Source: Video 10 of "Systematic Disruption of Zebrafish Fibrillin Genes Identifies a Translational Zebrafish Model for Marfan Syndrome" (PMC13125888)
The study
The authors disrupt the three zebrafish fibrillin genes (fbn1, fbn2, fbn3), which encode extracellular matrix proteins, using CRISPR/Cas9, and examine the development and function of the cardiovascular system. Human fibrillin defects cause Marfan syndrome.

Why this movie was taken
It is part of a set examining blood and vessel integrity in young fish. It shows the heart region of a living 3 days postfertilization zebrafish carrying Tg(globin:GFP), in which erythrocytes (red blood cells) are green. Only this one fluorescence channel is shown, in a single panel. The fish is identified as an fbn3–/– homozygous mutant by the video title; the descriptive line under that title says wild-type, which appears to be a copying error. The companion Video 9 is the wild-type heart at the same age. No clock or scale bar is seen in the frames supplied; frame interval, magnification and fish orientation are not stated.

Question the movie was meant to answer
Where are the erythrocytes in and around the heart of this fish, and how do they move over time?

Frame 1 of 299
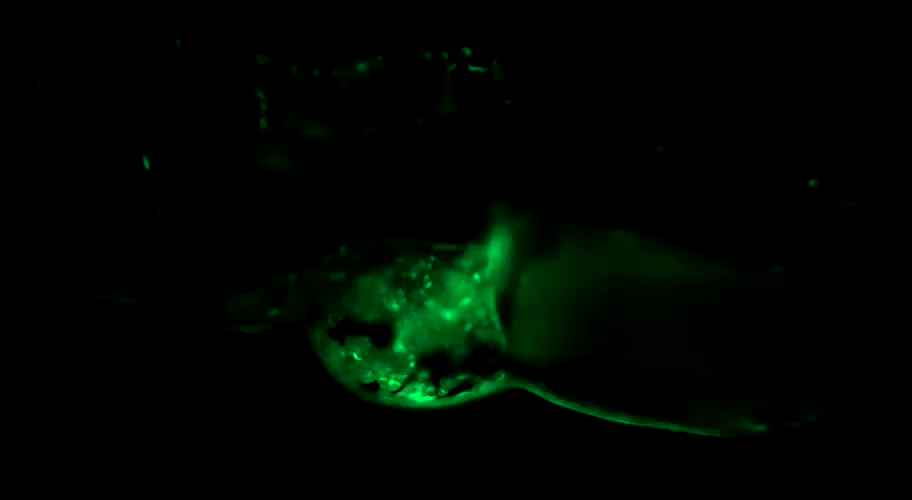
Erythrocytes are the tracers here: globin:GFP marks red blood cells, while the heart wall, endothelium and pericardium carry no label and must be inferred. By 3 days postfertilization, a zebrafish heart normally takes in venous blood at the sinus venosus, largely from the common cardinal veins crossing the yolk. It passes the blood through atrium, ventricle and outflow tract to the gill arches, head and trunk, keeping it sealed from the fluid-filled pericardial cavity. Fibrillins build extracellular microfibrils that support elastic tissue, so losing fbn3 could plausibly weaken vessel or heart walls. The movie tests whether blood stays enclosed and keeps moving.

In this fish, erythrocytes are concentrated in the bulging heart region in front of the yolk, with only scattered cells in the head, whereas the wild-type companion fish has crowded head vessels and a compact heart with a dark space around it. The signal fills much of a rounded space, as if cells had escaped into the pericardial cavity or a gap within the heart wall, although enlarged or overlapping chambers could look similar. The bright ventral floor is weaker evidence: the wild-type fish also has a fixed bright line along the ventral pericardium and yolk, so part of this layer may be skin or pigment fluorescence. A band at the yolk's front edge is probably venous inflow. The sharp dark patches are probably pigment cells masking the signal. Motion should distinguish pumped blood from trapped blood.

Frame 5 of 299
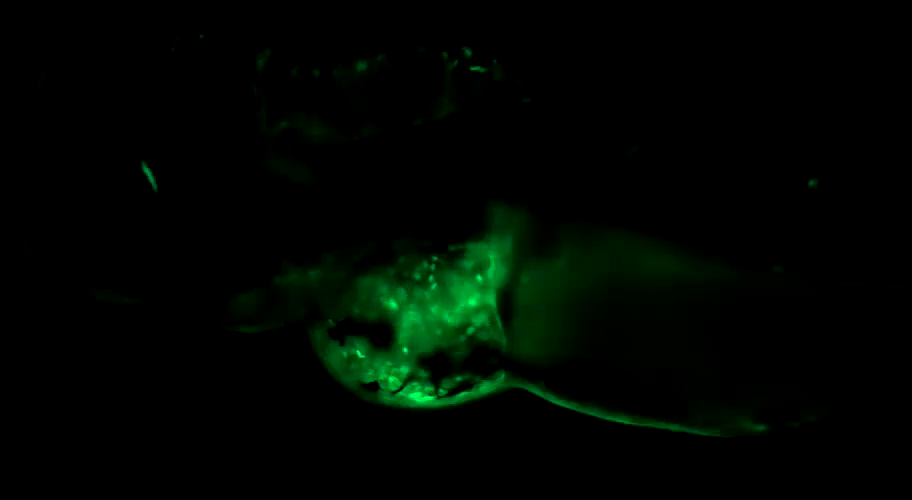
The heart is pumping, and the frames seem to catch a pulse of ejection. In the head, erythrocytes that were separate dots blur into faint lines tracing the vessels, a second cell follows the first past the snout as a long streak, and the cells just ahead of the heart also smear. All of this fits blood speeding up during ventricular contraction. Meanwhile the venous band at the yolk's front edge dims while the adjoining heart region stays bright and its forward part brightens, probably blood entering a relaxing atrium, although wall movement could also shift the signal.

Many erythrocytes do not join this flow. A small cluster higher in the heart region keeps its arrangement while shifting only slightly, as if nudged by the beat, and clumped cells near the ventral floor also stay put. This strengthens the case for cells pooled outside the stream beside a working circulation, but slow or adherent cells inside a chamber remain possible. The continuous floor layer is less telling, because fixed tissue fluorescence would be just as still. No cell is seen crossing a wall, so the site of any leak is unknown.

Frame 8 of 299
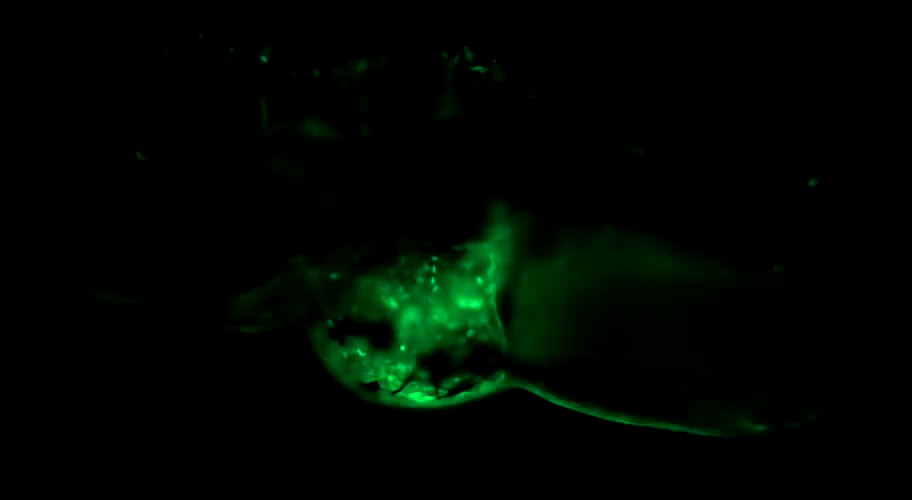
The pulse of ejection is dying away, probably as the ventricle stops contracting and begins to relax. Just ahead of the heart, the smear of erythrocytes shortens to a brief streak and then to a single round cell. The streak near the snout shrinks in the same order as it moves dorsally, though that cell may also be leaving focus. Slowing at both sites suggests that arterial flow is strongly pulsatile, with little forward push between beats.

Beside the venous inlet, a patch of erythrocytes becomes brighter and more compact. Blood is probably collecting in the atrium, or being squeezed together as the atrium contracts; the unlabelled wall leaves this open.

Four cells in the upper cluster swing from a staggered row into a straight file without being swept away, so the beat probably moves the tissue or fluid holding them. The ventral clumps also barely shift, as expected for cells outside the main stream, though stillness alone does not show that they lie outside a vessel.

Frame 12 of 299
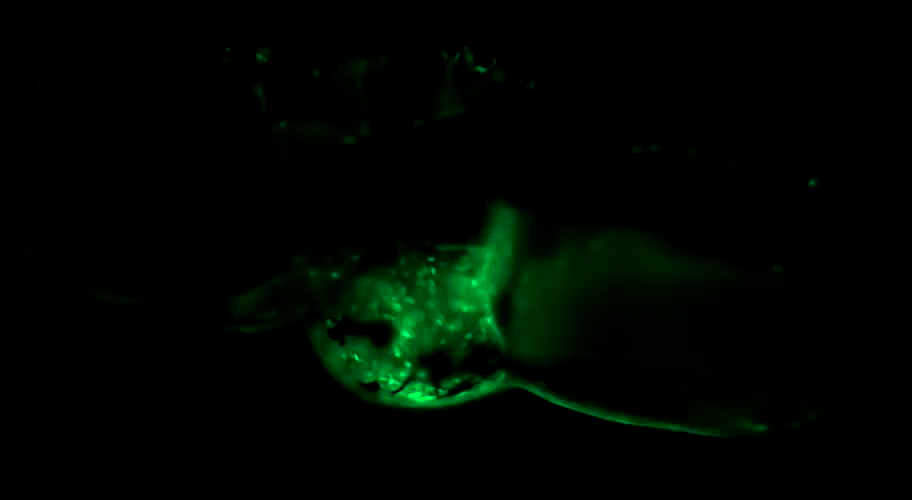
The heart appears to pass from filling into its next atrial contraction. Flow ahead of the heart is almost at rest while the compact patch beside the venous inlet smears and dims and a diffuse patch deeper in the heart region briefly brightens. This order fits a contraction sweeping forward through the atrium from its venous end, and weakens the idea that the patch was already being squeezed. The deep region then abruptly dims, and a column of separate cells lights up behind the large pigment cell. The column could be blood entering the ventricle, or loose cells drawn into the space the atrium gives up.

The venous band at the yolk's front edge widens and brightens. Returning blood is probably backing up while the atrium contracts, though some backflow is possible. Erythrocytes in the head stay as faint, separate dots, so no new arterial surge is evident.

The upper file of cells and the ventral floor layer stay largely in place through this shift. The clump just in front of the floor layer rearranges slightly, so loose cells may be jostled by the beat.

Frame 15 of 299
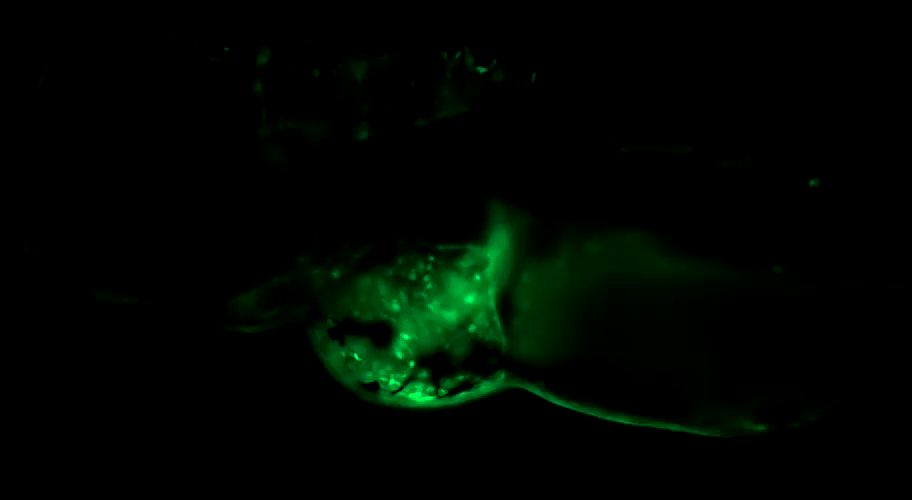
The heart has probably moved from atrial contraction into the start of its next ventricular ejection, with the atrium beginning to refill. The region beside the venous inlet fills with a broad, diffuse erythrocyte signal, while the venous band at the yolk's front edge begins to narrow. This supports the earlier idea that blood backed up there and then drained into a relaxing atrium. The deep region behind the large pigment cell stays dim, whereas the area above that pigment cell brightens slightly, as expected if the blood has moved forward into the ventricle, though wall movement could contribute. Downstream, several erythrocytes just ahead of the heart and in the head begin to blur or shift, and a row of faint dots dorsal to the yolk merges into a line, as expected when arterial flow speeds up.

The upper file of cells loosens back into a staggered row, reversing its earlier swing. These cells probably rock with each beat rather than travel with the blood, which favours erythrocytes held outside the stream. The ventral floor layer does not move at all, so it could be settled blood or fixed tissue signal.

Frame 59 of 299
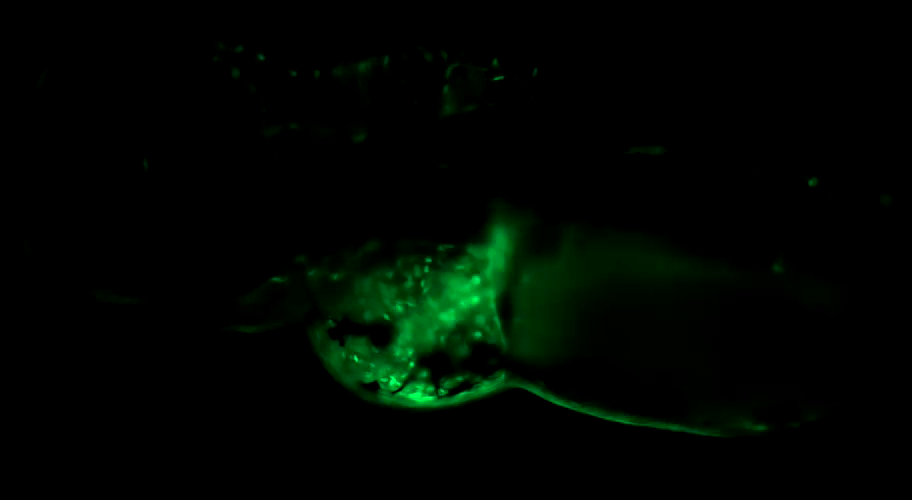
The heart keeps a regular beat over this interval, with no visible change in where erythrocytes pool. In the latest cycle, blood again brightens beside the venous inlet and spreads forward to the deep region behind the large pigment cell. That region fills gradually and then abruptly dims while flow ahead of the heart is at its slowest; the surge there follows about three frames later, as the inlet region refills. The wild-type companion shows this same order for its atrium, so the abrupt emptying is probably atrial contraction filling the ventricle, with ventricular ejection coming next. The unlabelled walls still leave chamber identity inferred.

The upper file of cells straightens during filling and becomes staggered again around the probable ejection, so it most likely rocks with the wall or the surrounding fluid.

The loose clump in front of the ventral floor layer is more mobile than I suggested earlier: as the deep region empties it breaks into separate cells, then partly regathers. A contracting atrium and filling ventricle probably stir the fluid around them. The floor layer itself stays in place without growth, so it gives no sign of a rapid ongoing leak.

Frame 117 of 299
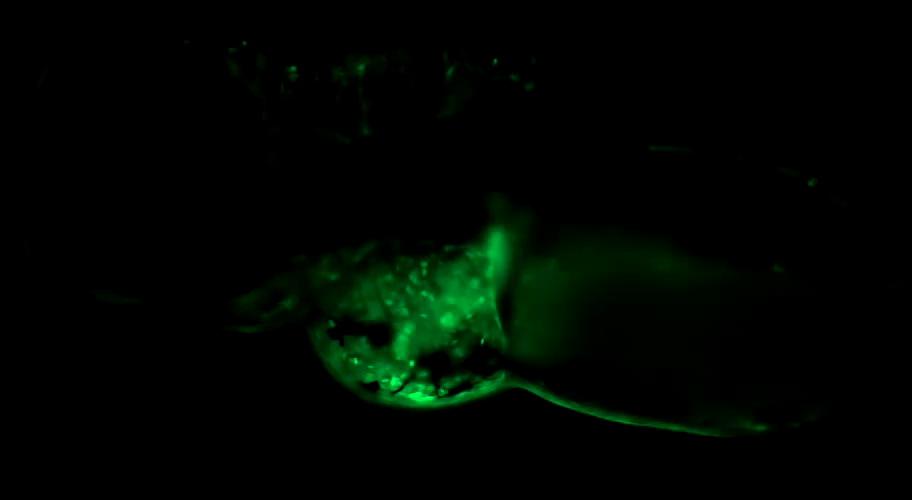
The heart keeps pumping at a similar rhythm, and erythrocytes stay distributed much as before. Head vessels now hold different arrangements of cells, including a faint line running ventrally, so blood is still passing through them. By contrast, the ventral floor layer has neither grown nor cleared, which suggests little net leak or drainage over this interval. The upper file has partly come apart: two bright cells still sit together at its top while the others have spread, so these cells are held only loosely.

The latest beat sharpens the picture of the loose cells. As blood spreads from beside the venous inlet into the deep region, they crowd against the floor. When that region abruptly empties, a narrow column of erythrocytes appears behind the large pigment cell and is still there as the inlet region refills. Earlier in the beat, the previous column breaks into separate cells, then fades as flow ahead of the heart surges and the floor clump becomes denser. This timing suits blood filling the ventricle and then being ejected. It also suits loose cells outside the chambers being drawn in as the atrium shrinks and pushed back as it refills, so the column's place remains open.

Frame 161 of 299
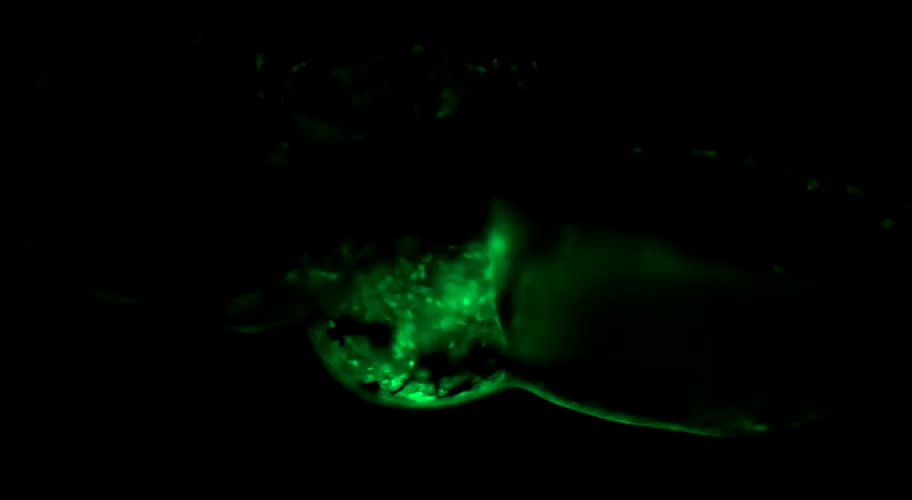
The heart is still pumping in the same sequence, and the circulation downstream remains open. Separate erythrocytes now show along two lines dorsal to the yolk. Those in the upper line run tailward in bursts, as expected in the dorsal aorta, and the lower line is probably the cardinal vein. One cell there holds its position while others shift, so it may be stuck to the wall. Different head vessels now carry cells, as expected from continuing flow.

The latest beat shows that the column behind the large pigment cell contains individual erythrocytes. When the deep region is full, the loose cells are packed against the floor. As it abruptly empties, that clump loosens and a column of distinct cells appears just above it, before flow ahead of the heart surges. An atrium pulling back is probably drawing surrounding fluid and cells into the space it vacates, although blood entering the ventricle at the same moment could overlap or account for it.

The ventral floor layer is unchanged, so the pool shows neither obvious leak-driven growth nor clearance. The upper cells have been rearranged into a small cluster, so the pool's members are not all fixed in place.

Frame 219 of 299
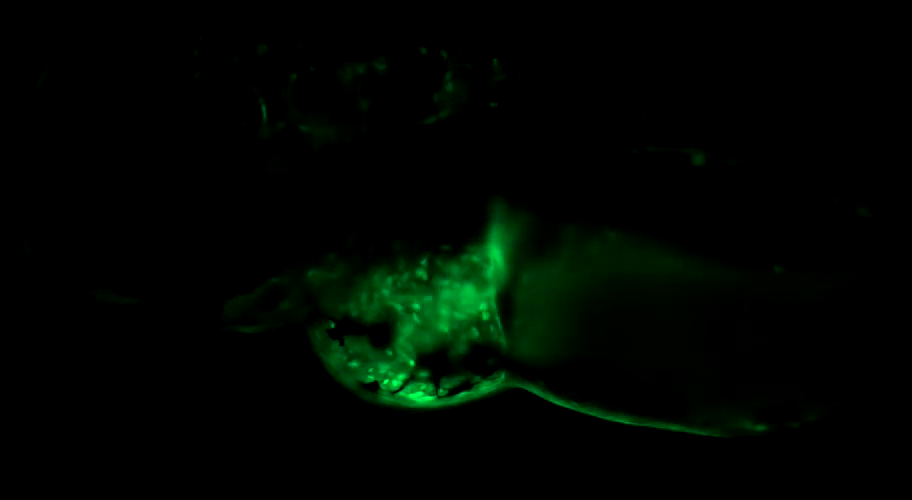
The heart keeps its rhythm, and the pooled erythrocytes are neither clearing nor visibly increasing. In the latest beat, blood gathers beside the venous inlet, spreads into the deep region, then disappears from there as the atrium probably contracts; the inlet region refills and head cells smear into lines a moment later, as expected with ejection.

More separate erythrocytes now show between the probable atrium and the yolk's front edge. As the inlet patch shrinks, some stretch into short streaks, then return to dots as it refills. The contracting atrium probably draws loose cells into the space it vacates, although they could lie inside a chamber. The column behind the large pigment cell is now weak as the inlet refills, so how cells occupy that space varies.

Above the posterior yolk, the erythrocyte that had held its place is joined by another arriving from the tail at about frame 170. By frame 179 the site is empty and two cells are moving headward, so the held cell was probably jostled or swept free in a vein. Later, one of the cells in this lower line creeps headward, stops for several frames while outflow is quiet, and moves on with the next ejection. This fits slow, pulsatile venous return below the tailward arterial row.

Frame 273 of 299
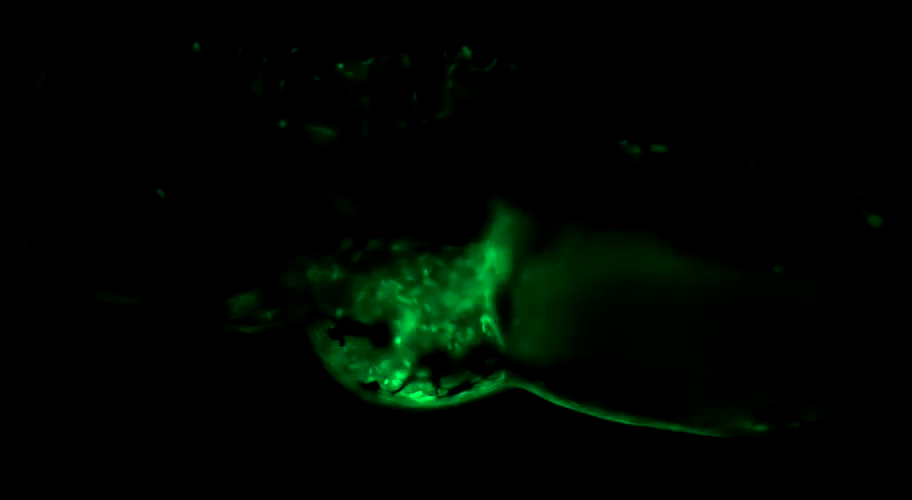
The heart is still emptying and refilling in the established order, and the pooled erythrocytes persist. The ventral floor layer and upper cells show no clear growth or loss, so any continuing leak is too slow to register over this interval.

The probable atrial contraction again looks abrupt: loose cells around the large pigment cell smear into curved streaks as the deep region empties, fitting rapid displacement of fluid while flow ahead of the heart is still slow. Then, as the outflow surges and the atrium refills, one bright erythrocyte rises from near the floor while the floor clump becomes denser. Loose cells therefore do not all move the same way; the fluid probably circulates, or that cell adheres to moving tissue that rises as the ventricle ejects. Beside the yolk's front edge, a small cluster is compact while the probable atrium is full and spreads open when it shrinks, so it too seems rocked by the beat.

Blood still passes beyond the heart. Above the posterior yolk, an erythrocyte pauses, advances headward during ejection, then slows, supporting pulsatile venous return, perhaps aided by atrial filling.

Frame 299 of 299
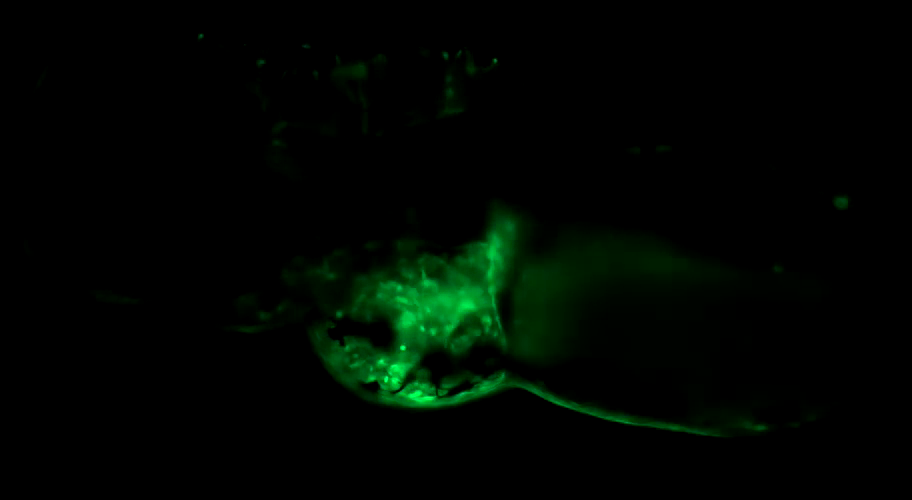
The heart completes another beat, and the pooled erythrocytes again rock without dispersing. One bright cell just above the floor clump drops quickly as the inlet signal weakens and the venous band widens, climbs back more slowly, and ends where it began. It has retraced this path, about two cell diameters, to almost the same two end points in beat after beat since the start. Such precision favours a cell stuck to the moving heart surface or to tissue tugged by it, over one circulating freely in fluid. It drops as the atrium probably empties into the ventricle and climbs while the inlet refills and cells ahead of the heart smear, so the tissue holding it probably moves down with ventricular filling and up with ejection.

Flow downstream stays pulsatile: a cell near the snout creeps, then jumps forward as head cells blur into lines. Above the posterior yolk, an erythrocyte continues headward.

The ventral floor layer persists to the end. Together, the beats support a working circulation beside a stable population of probably extravasated erythrocytes. When and where they escaped, and whether fbn3 loss caused it, cannot be told from this fish alone.

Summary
The heart of this fish drives a pulsatile circulation beside a second, apparently trapped population of erythrocytes. Venous blood enters at the yolk's front edge, gathers in the probable atrium, passes to the probable ventricle and is ejected toward the head, although the unlabelled walls leave the chambers inferred. The heart makes about 20 regular beats of roughly 14.5 frames each, against 13.5 in the wild-type companion. Real heart rate is unknown because the frame interval is not given, and every third frame is a repeat, so single-frame pauses mean nothing. The deep region fills gradually and then empties within about three frames. Flow ahead of the heart is slowest at that moment and surges about three frames later, the same order shown by the wild-type atrium. The abrupt step is therefore probably atrial contraction, followed by ventricular ejection.

Head cells blur into lines during ejection (frames 1–5), slow by frame 8, and surge again from about frame 15. Loose cells are rocked by each beat. One bright cell above the floor retraces the same short path throughout, so it is probably stuck to moving tissue. The upper file of cells is gradually rearranged (frames 88–219), and the kymograph shows other bright cells shifting from beat to beat. The pool is persistent, but its cells are not all fixed.

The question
The movie answers this partly. Erythrocytes lie in two places. Some travel through the heart, the venous inlet and sparse head and trunk vessels, moving in pulses. In the trunk they run tailward in an upper line and headward in a lower one. Many others remain around the heart as loose cells that shift with the beat (frames 5–299). The wild-type companion has a dark space around a compact heart, so these cells are abnormal relative to that fish and leakage is the best reading. The still ventral floor layer is weaker evidence, because the wild-type fish has a fixed bright line there too. Leakage is not proven: no wall is labelled, chambers overlap in depth, and no cell is seen crossing a wall. The space could be the pericardial cavity, or a gap between heart muscle and detached endocardium, which the study describes in severely affected mutants. The cells are present from frame 1, so the movie cannot show when they escaped, and one fish of each genotype cannot establish the role of fbn3.

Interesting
1. Circulating erythrocytes are sparse. At any moment blood lights about a seventh of the head-vessel area lit at some time in the movie, against about half in the wild-type companion. Bleeding around the heart may have depleted the circulation, or fewer cells may be made. I am fairly confident of the difference between these two fish, less so of the cause, since focus and exposure could contribute. Counting cells passing through one trunk vessel in mutants and wild-type siblings, with total erythrocyte counts, would test it.

2. Pooled cells combine beat-locked rocking with slow displacement over many beats (upper cells, and the kymograph at about frames 90–260). The heartbeat may slowly stir the surrounding fluid, while cells such as the bright one above the floor stay attached to the heart surface. I am confident of both patterns, less so of which layer holds the cells. Light-sheet imaging with labelled endothelium and myocardium, then briefly stopping the heart, would separate these.

3. One cell above the posterior yolk holds its place from frame 1 until another erythrocyte reaches it from the tail near frame 170. By frame 179 the site is empty and two cells move headward. It had probably stuck to a vein wall and was then knocked or swept free. I am confident of the sequence, but cell identity is uncertain where the two overlap. Imaging with an endothelial reporter and measuring dwell times in mutants and siblings would show whether such adhesion is unusual.

